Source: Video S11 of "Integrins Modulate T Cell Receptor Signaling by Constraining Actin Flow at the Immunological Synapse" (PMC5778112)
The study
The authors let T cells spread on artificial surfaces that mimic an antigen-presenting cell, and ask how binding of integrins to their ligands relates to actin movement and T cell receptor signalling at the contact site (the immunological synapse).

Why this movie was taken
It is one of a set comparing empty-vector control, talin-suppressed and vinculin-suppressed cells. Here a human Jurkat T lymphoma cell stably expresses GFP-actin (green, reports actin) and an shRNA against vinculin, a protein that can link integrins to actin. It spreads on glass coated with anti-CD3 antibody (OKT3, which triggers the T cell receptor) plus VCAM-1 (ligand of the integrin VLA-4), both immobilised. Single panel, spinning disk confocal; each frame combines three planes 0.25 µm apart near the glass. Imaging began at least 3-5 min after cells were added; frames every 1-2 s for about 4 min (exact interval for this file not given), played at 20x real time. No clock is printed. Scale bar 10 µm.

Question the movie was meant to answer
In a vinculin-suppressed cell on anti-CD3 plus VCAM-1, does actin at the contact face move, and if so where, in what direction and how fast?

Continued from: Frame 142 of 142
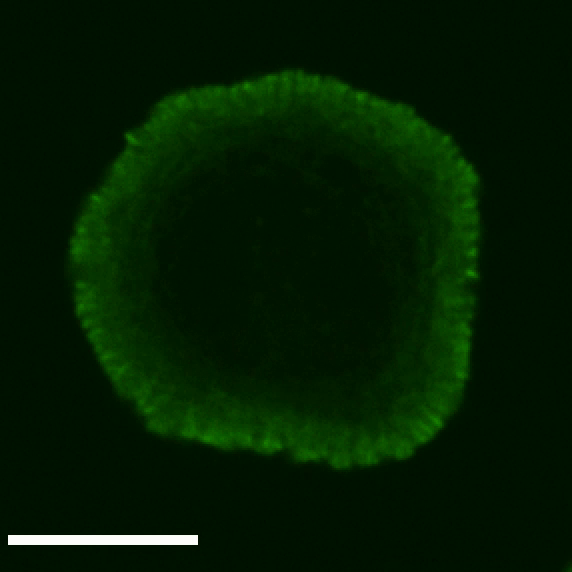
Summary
In a T cell on anti-CD3, TCR signalling drives branched actin assembly at the contact edge, and myosin II is thought to gather filaments into arcs further in. VCAM-1 holds the integrin VLA-4, which talin and vinculin can couple to this network. This vinculin-suppressed Jurkat cell had already spread at frame 1. It kept a contact about 22 µm wide, losing only about 4% of its area, with a dense lamellipodial rim, fainter arcs and an actin-poor centre throughout the roughly 4 min (142 frames at 1-2 s).

Actin flowed inward all round the contact from start to end. Above this flow the edge stayed nearly still for the first 10-20 s; the upper right flank then began to retreat (frames 11-18), and separate segments withdrew and recovered by 0.3-1 µm: the top retreated by frame 62 and recovered by frame 80, and the right flank advanced, withdrew and partly recovered between frames 80 and 128. Local assembly and removal were therefore roughly balanced. The overall dimming is probably mostly photobleaching, with focus shifts adding briefer changes, so it does not show actin loss.

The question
Actin moves in this cell, and it moves toward the centre. Rim texture flows inward at about 0.035-0.04 µm per frame up to frame 98 and about 0.05 µm per frame afterwards, which is roughly 0.02-0.05 µm/s. The arcs move at about 0.017 µm per frame, roughly 0.01-0.02 µm/s, and the central filament does not share the motion. The inward direction holds in every sector, so drift cannot explain it. Single structures show the same: a dense spot in the lower left rim travels 1 µm between frames 18 and 37 and slows as it leaves the rim, and the right bundle moves about 1.6 µm between frames 60 and 140. The exact frame interval sets the remaining uncertainty in speed. Jurkat cells on mobile anti-CD3 average about 0.09 µm/s, also slowing toward the centre [PMC2912367].

In other work, VCAM-1 slows lamellipodial flow in control Jurkat cells and suppressing talin or vinculin relieves this [PMC6156151]. One cell cannot test that. In the companion movies, rim actin moves about 0.04-0.05 µm per frame in a control cell on the same ligands and about 0.15 µm per frame on anti-CD3 alone, but the frame intervals may differ. Many cells with known intervals are needed.

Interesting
1. Rim flow rises by about a third after frame 98 while the arcs keep their speed. Polymerisation may have increased, or integrin drag fallen; a focal shift at that time could also contribute. The change is clear, its cause is a guess. Imaging actin with VLA-4 or talin at fixed focus, with and without Arp2/3 inhibition, would help.

2. Edge segments switch independently between advance and withdrawal although flow stays inward beneath both. On the right flank (frames 62-98) the edge advances while the bundle behind it moves inward. Local polymerisation probably decides the edge's direction; membrane tension or a shared actin pool might balance the segments. Edge-velocity and flow maps together, in control and suppressed cells, would test it.

3. A filament crosses the actin-poor centre from about frame 15 to 44, then shortens to a stub by frame 62. It could be a stable bundle that disassembles, perhaps formin-built. I am moderately sure of the shortening, though it may have tilted out of the planes. Deeper z-stacks and formin inhibition would help.

